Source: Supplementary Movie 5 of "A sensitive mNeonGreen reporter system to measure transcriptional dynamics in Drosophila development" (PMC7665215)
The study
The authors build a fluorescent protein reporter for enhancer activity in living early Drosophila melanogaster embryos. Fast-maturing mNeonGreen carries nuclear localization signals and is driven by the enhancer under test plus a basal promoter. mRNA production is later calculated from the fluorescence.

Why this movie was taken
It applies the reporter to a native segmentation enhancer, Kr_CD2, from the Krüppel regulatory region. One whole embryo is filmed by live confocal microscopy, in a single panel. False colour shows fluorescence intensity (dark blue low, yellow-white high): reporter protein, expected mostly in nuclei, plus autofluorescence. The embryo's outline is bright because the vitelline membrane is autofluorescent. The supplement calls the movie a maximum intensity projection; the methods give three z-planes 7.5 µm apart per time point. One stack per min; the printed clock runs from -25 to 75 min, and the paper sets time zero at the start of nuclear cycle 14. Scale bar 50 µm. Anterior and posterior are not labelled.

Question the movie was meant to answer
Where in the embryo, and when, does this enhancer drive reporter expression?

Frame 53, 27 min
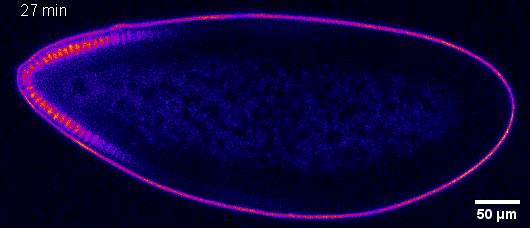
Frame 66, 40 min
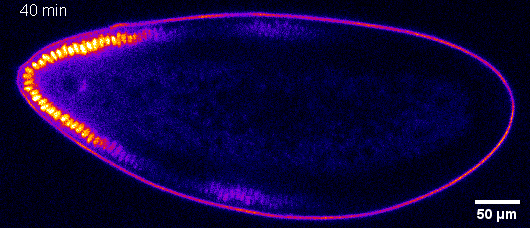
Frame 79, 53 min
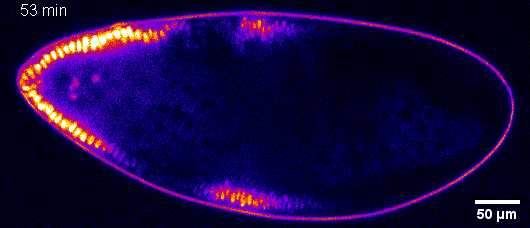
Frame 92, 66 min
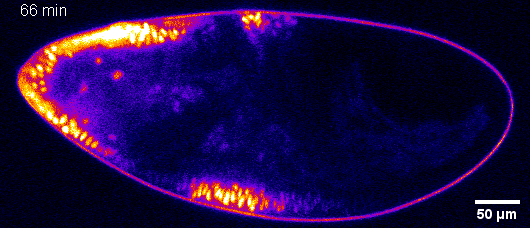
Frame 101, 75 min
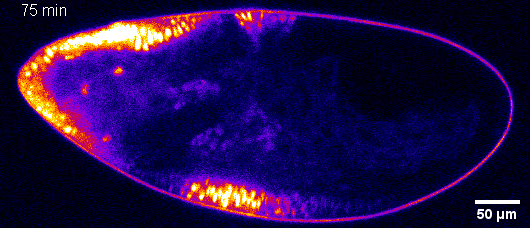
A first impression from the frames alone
Loss of distinct nuclear reporter sweeps through the cap, and the dorsal patch stays hazy for about 20 min. Seen: separate nuclei give way to bright haze dorsally from about 54 min, the hazy patch extends forward, and the pole and ventral row follow from about 62-69 min. Some nuclei just behind the dorsal patch stay distinct. Known: mitosis releases nuclear proteins, and cycle 14 head mitoses occur in timed domains. Inference: this ordered spread could be mitotic domains read out by the reporter. However, one mitosis lasts only minutes, so the long dorsal haze also needs asynchronous divisions, overlapping cell layers, saturated display or poor re-import.

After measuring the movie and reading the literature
Head cell nuclei lose their reporter in patches
Late in the movie, separate patches of head cells lose their sharp glowing nuclei at different times, most likely because those cells enter well-known patterned divisions that let nuclear proteins spill out, although the divisions themselves were not imaged.

After gastrulation begins, the fly head leaves its long cycle-14 pause and divides in patches called mitotic domains. This reporter carries three nuclear localization signals, so opening of the nuclear barrier should turn sharp nuclei into filled cells.

Untested first: chromosomes were not imaged, separate planes are unavailable, and no mutant exists here. The only division test possible, counting nuclei in recovered patches, showed no doubling. A single optical section through spreading daughters may hide it.

Seen: in the Kr_CD2 embryo, nuclear contrast falls below 0.6 of baseline in 5 of 12 windows tiling the cap. The first loss is dorsal at about 56 min, then in front of it and at the pole from about 66 min. At the dorsal onset saturated pixels become fewer; the pole hardly saturates, its bright values fall and its median rises. Trunk nuclei stay sharp, excluding defocus.

The first reading is too broad in two ways. Dorsal-anterior nuclei between patch and pole remain distinct, and most of the ventral row does not cross the threshold, so there is no single sweep. The 20 min dorsal haze is not demonstrated, because up to 61% of that patch is clipped.

The second scorable embryo, hb_ant, is nearly unsaturated. There 8 of 14 windows lose contrast. Four reached their minimum early enough to be followed: two regained over 0.8 of baseline and two about 0.7; four were still falling when the movie ended. Neighbouring windows never dipped. Patches of rounded head cells appear from about 63 min in an MS2 movie (by eye). Published head mitotic domains match in place and time.

Several measurements go against simple mixing. Apical signal rises before nuclear loss and also in a stable window, and falls in one hb_ant patch as nuclei vanish; signal in the section is not conserved. Kr_CD2 barely recovers. Tissue movement therefore contributes. I still infer division as the main cause, at 0.85; release, slow re-import and domain identity remain inference for these two embryos.

The paper does not report this. Figs 1-3 and Supplementary Figs 8, 9 and 12 show none of it, and reconstructions end at about 45 min, so published conclusions stand. A link to the dip in Supplementary Fig. 8b is weak, because the hb_ant cap falls before nuclei disperse and Kr_CD2 does not dip.

Overall: a real but mostly ordinary event, useful as a caution when reading nuclear reporters after gastrulation.

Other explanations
Cell tilting, overlap or movement out of plane during head morphogenesis (main cause about 10%): fits non-conserved mean signal, lack of doubling and early apical rise; does not easily explain sharp patch borders and return in place beside unchanged neighbours.
Saturation as the sole cause (about 2%): true for the late dorsal haze; cannot explain the dorsal onset, the pole, or hb_ant.
Regulated export, failed import, rupture or death (about 2%): untested; return in hb_ant argues against rupture or death.
Defocus, drift, bleaching (about 1%): trunk nuclei stay sharp in the same frames.

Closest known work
PMC9262390 (opened, passages), nearest: mitotic domains 1, 3, 5 divide in the dorsal head at gastrulation. Same place and stage; uses spindle and cortex markers.
PMC12527948 (opened, passages): head mitotic domains about 20 min after gastrulation, apical rounding, absent in stg. Same timing; about mechanics.
PMC5374399 (opened, passages): says cells resume division in mitotic domains with gastrulation; no reporter dispersal in passages read.
Foe 1989: known only as a reference, not opened. PMC4331435: abstract only.
Left as new: only that this enhancer-driven NLS reporter loses nuclear contrast patch by patch in these two embryos.

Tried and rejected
Apical brightening as a signature of mixing: rejected, inconsistent. Nuclear doubling: not found. The grid threshold gave recovery above 0.8 at 4 of 11 hb_ant positions and 0 of 12 Kr_CD2 positions; fixed hb_ant windows in a check were picked by eye, so the tiled windows of a check are used for counts. Dorsal Kr_CD2 recovery is unmeasurable (61% clipped). Frame 99 has the largest frame difference (6.4, median 4.7), but most losses precede it; the ventral +100 loss at f99 does not. Bcd3 reporter brightens dorsally from about f94 but is too dim to score. Searches match titles and abstracts only.

